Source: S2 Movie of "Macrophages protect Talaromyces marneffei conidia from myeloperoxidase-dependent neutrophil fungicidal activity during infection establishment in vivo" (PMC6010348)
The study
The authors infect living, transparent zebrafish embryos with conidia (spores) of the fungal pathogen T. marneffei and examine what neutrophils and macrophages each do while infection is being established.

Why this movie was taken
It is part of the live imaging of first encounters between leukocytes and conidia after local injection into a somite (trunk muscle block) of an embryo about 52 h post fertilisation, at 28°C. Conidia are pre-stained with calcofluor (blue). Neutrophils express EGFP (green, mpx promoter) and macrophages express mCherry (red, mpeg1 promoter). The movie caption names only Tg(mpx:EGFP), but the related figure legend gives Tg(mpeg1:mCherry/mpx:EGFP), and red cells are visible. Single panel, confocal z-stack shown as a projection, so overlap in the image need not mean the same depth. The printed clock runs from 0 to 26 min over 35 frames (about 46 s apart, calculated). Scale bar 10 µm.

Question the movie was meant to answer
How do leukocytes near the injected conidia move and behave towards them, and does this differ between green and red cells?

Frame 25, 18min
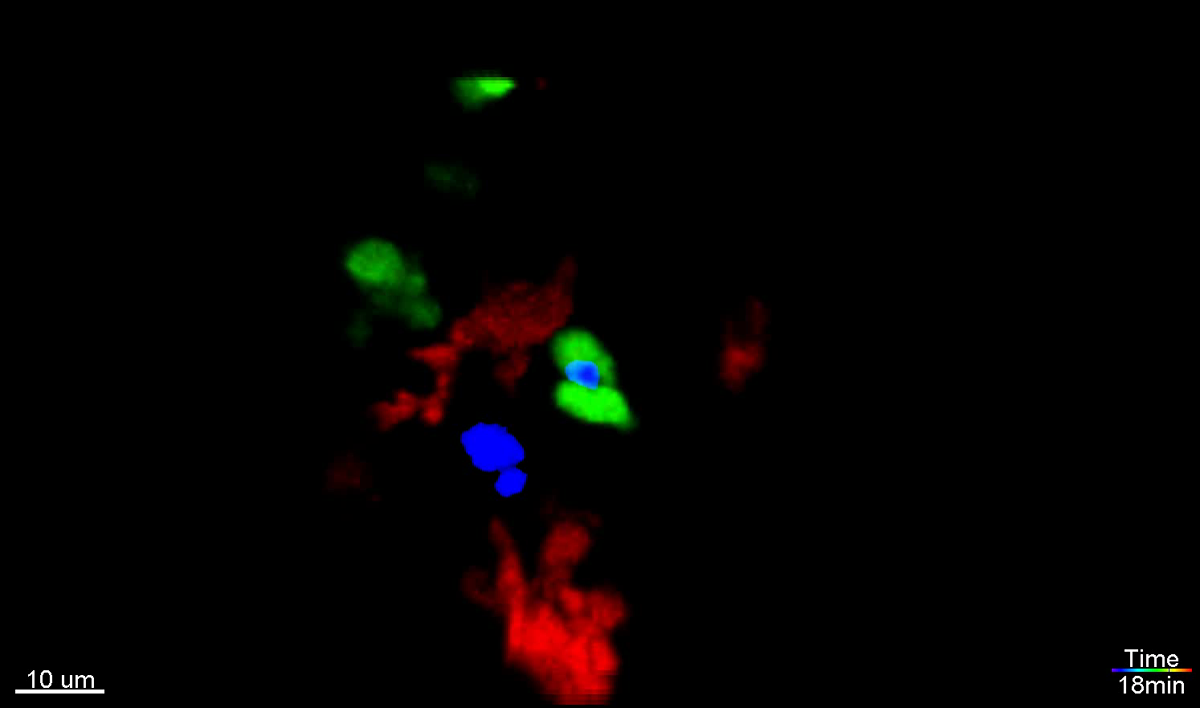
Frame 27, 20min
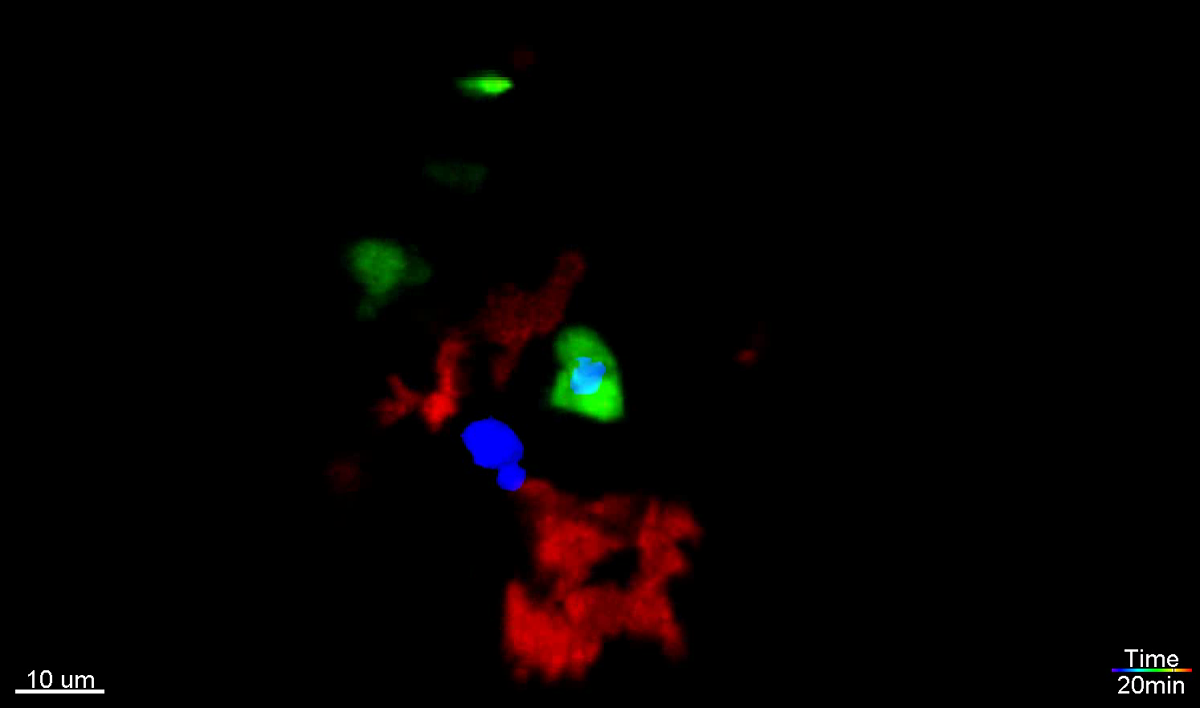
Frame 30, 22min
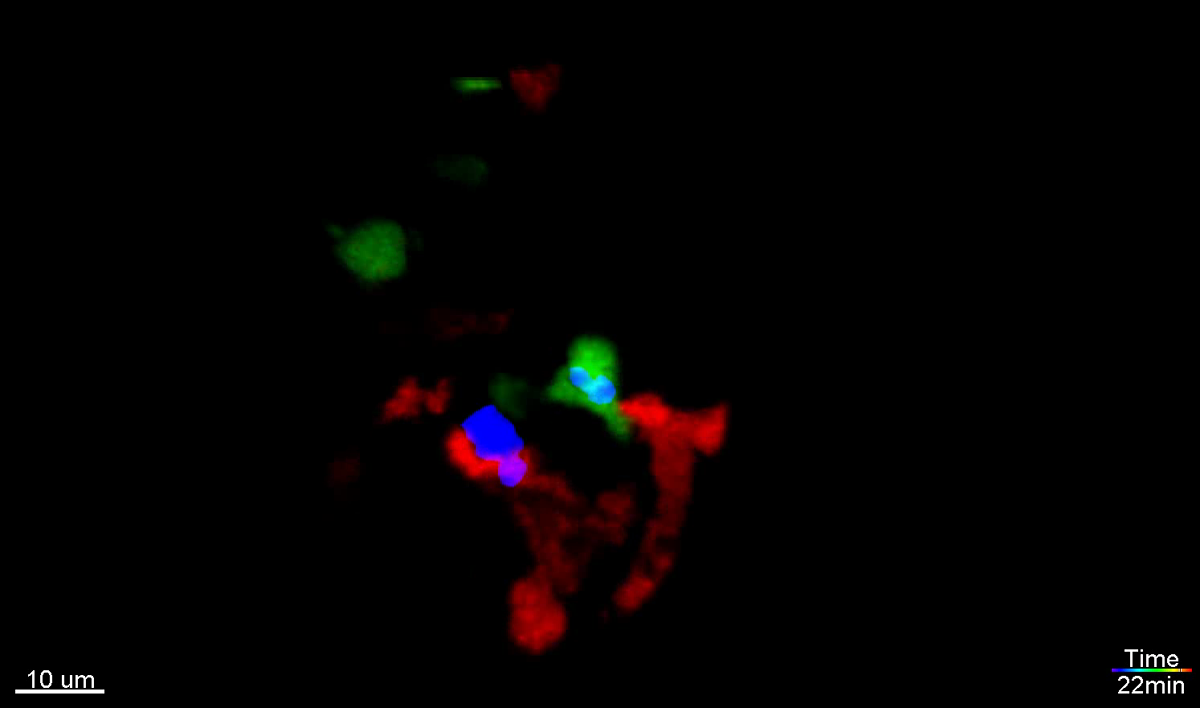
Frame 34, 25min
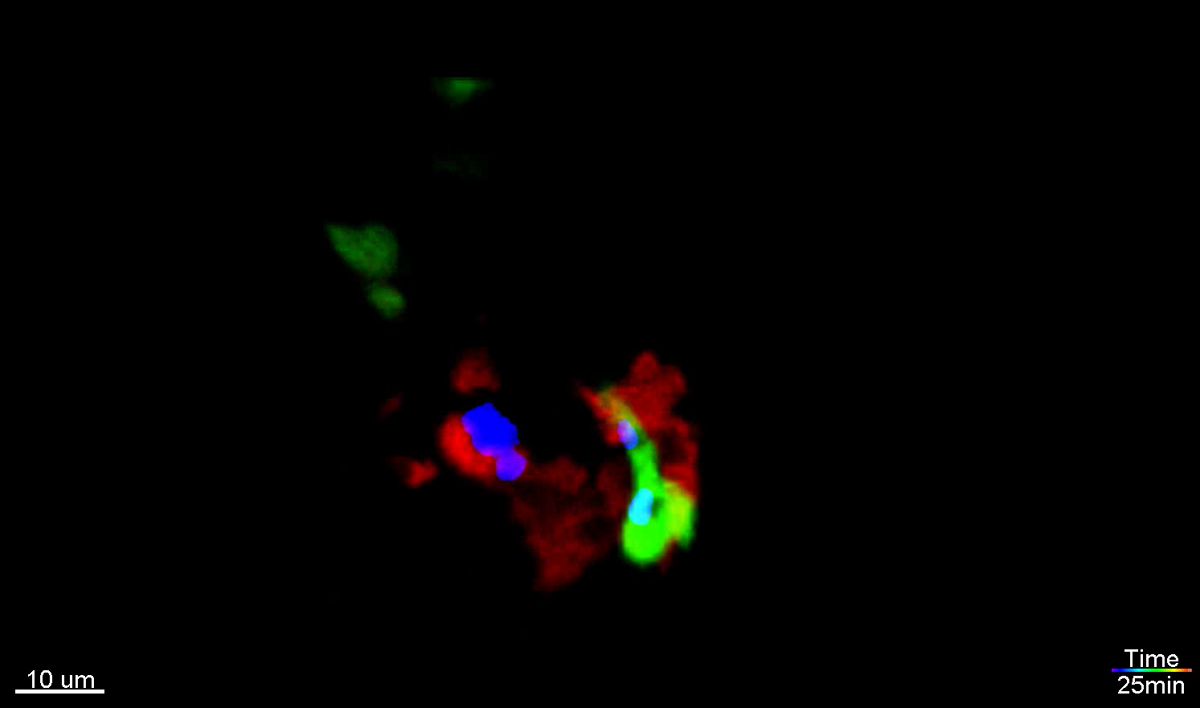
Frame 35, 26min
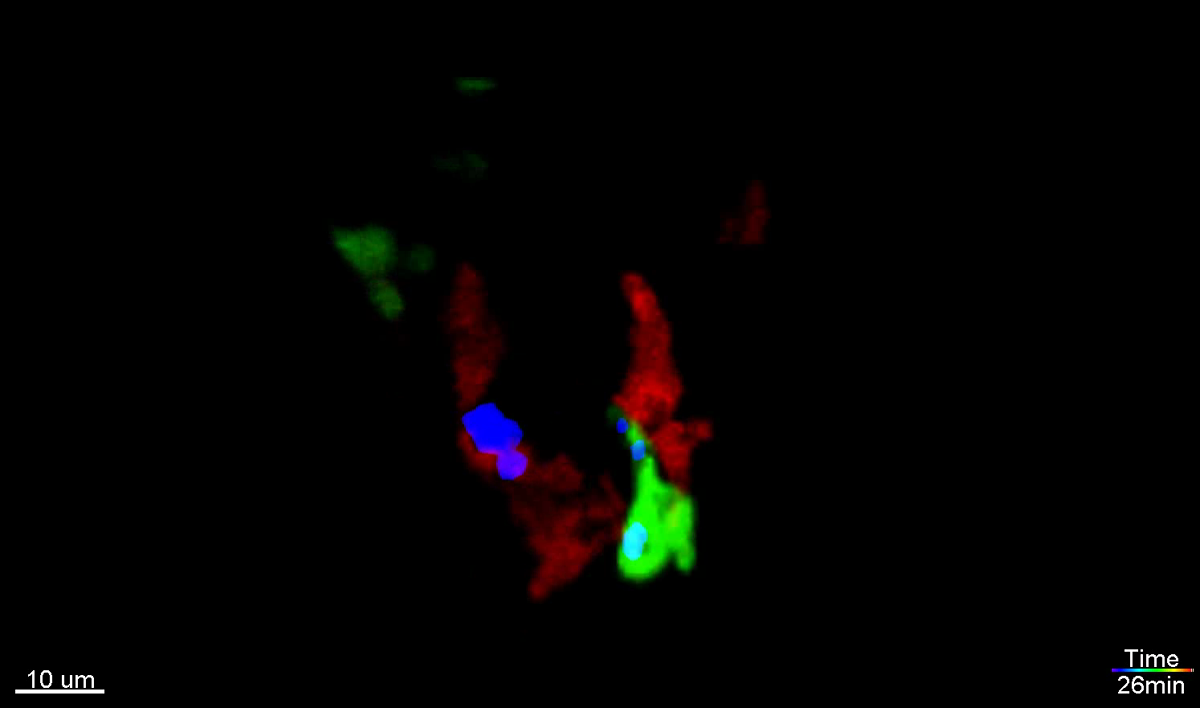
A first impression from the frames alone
Cell body and fungal cargo pass through a thin strand within one interval, reversing cell polarity. Frames show a round EGFP body with a thin process at 24 min and a forked strand at 25 min. One interval later the round body is gone and calcofluor lies in a new bright body and in the trailing part. Displacements of about 7-11 µm in 46 s are far larger than the earlier shift of about 2 µm. Inference: the process anchored as a new front and rear contraction squeezed cytoplasm and spores through a confined gap. How stiff cargo 2-3 µm wide passes such a neck, and whether loading affects polarity, is not explained by the background.

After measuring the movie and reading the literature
Spore-loaded neutrophil threads a narrow neck, repeatedly
A white blood cell carrying swallowed fungal spores poured itself and its cargo through a neck about 2-3 micrometres wide, and a wider, longer version of the same recording shows it going back and forth along that path four times in about 38 minutes; why it does so is untested.

What caused the passage cannot be tested here: there is no tissue channel, raw z-stack, nuclear or myosin marker, or second loaded cell at the same spot. What follows is one cell in one embryo.

The event itself is real. After capturing its spores, the neutrophil sits almost still for about seven minutes (0.1-1.0 um per frame). In frame 33 it is a dumbbell: round body, strand 2-3 um wide and forked tip, with the larger calcofluor object (2.9 x 3.8 um) filling the neck. One frame later the body is at the other end. The large object has moved 11.1 um and the small one 6.8 um, in the same order. Green recovers to this cell's earlier value, though saturation weakens that check.

Two parts of the first reading fall. The speed is ordinary: the same cell covered 8-10 um per frame before it carried cargo, and 5% of S3 steps are at least 8.1 um. Nor did polarity clearly reverse: the last earlier movement was downward and a lower-right process was already present. Rear contraction is untested.

S3 proves to be the wider, longer view of the same recording (correlation 0.97-0.99 in four tested frames). It is no replicate, but it shows what followed. Four passages along the same path, two down and two up, are visible frame by frame over about 38 minutes. A fifth, near frame 141, appears only in the kymograph where another green cell overlaps. Reversals therefore occur, but later than claimed.

In three of five later stays, cargo rests near one drift-corrected point: the small particle twice when the cell lies below, the large spore once when it lies above. In the other two it does not. This suggests, without proving, a fixed gap where cargo catches. Tail tethering, by the particle or by a macrophage, is a serious rival: red overlaps the particle at S3 frame 41, and at frames 36-40 it shows almost no green. It is back in green by frame 43, so no completed transfer is seen.

An apparently unladen S1 neutrophil passes through a similar waist, about 2-3 um, so threading needs no cargo. The nearest paper opened, PMC6746390, describes spores passing from tethered neutrophils to macrophages; reversal in channels is also known. Fig 4D shows the 26 min end state but not the passage. What remains new is repeated threading by one loaded cell. The decisive test is the original z-stack with a tissue channel, comparing loaded and empty cells at the same gap.

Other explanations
1) Strand is a second neutrophil. For: dim neck (green 75) at frame 33; green rises. Against: round body vanishes, cargo order kept, S3 shows one cell with the same cargo through frame 82. 0.03.
2) Round body left the imaged depth. Against: no body remains in the wider S3 view; Fig 4D at 26 min shows body and cargo inside the volume. 0.02.
3) Tail tethered by the small particle or by a macrophage, with recoil to it. For: trailing particle still for 6 and about 18 frames; at frame 33 red 61 over the spore in the neck (ring 36); at S3 frame 41 red 114 on the trailing particle; Fig 4D yz shows tail against red. Against: particle moves back up with the cell in frames 42-57, when the LARGE spore rests near the same place. 0.35; can coexist with a gap.
4) Attempted spore transfer to a macrophage (shuttling). Against: in frames 42-44 the particles are back in green. 0.1. At frames 36-40 the trailing particle has almost no green (1-8), so whether it is then inside the neutrophil is not shown.
5) Ordinary uropod stretching without a fixed gap. For: normal speed, S1 waist, 10% of S3 green objects >=25 um long (some probably merged). 0.25.

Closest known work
PMC6746390 (opened, passages; nearest): shuttling of conidia from neutrophils to macrophages in this zebrafish model. Same: loaded neutrophils, drawn-out tethered shapes beside macrophages, slow before and faster after. Differs: there cargo changes cell; here it is back in the neutrophil. Left as new: one loaded neutrophil repeatedly threading the same path, not described in the passages read. Its movies were not viewable, so overlap with this recording cannot be excluded.
PMC8595366 (opened, passages): HL60 neutrophils in narrow channels; weakly polarised, slow cells reverse more readily. Same: reversal along a line. Differs: in vitro, optogenetic, no cargo.
Abstract openings only: PMC6257957, PMC6250837 (nuclei through small pores), PMC10431918, PMC3808352 (uropod detachment and retraction), PMC6805013 (polarity in confinement); none deals with phagocytosed cargo there.

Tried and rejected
Second cell or depth loss: rejected by cargo and S3. Exceptional speed: rejected against the same cell earlier and S3 steps. Polarity reversal at frames 32-34: not supported. Completed shuttling: not seen. S3 as independent replicate: rejected, same recording. Fixed resting point in every stay: rejected, 3 of 5. Fifth passage: downgraded, identity uncertain. An S3 script failed and was rerun; a full-frame registration gave no output and was replaced. Loaded versus unloaded speed in S3 not used: 'laden' meant projection overlap only.

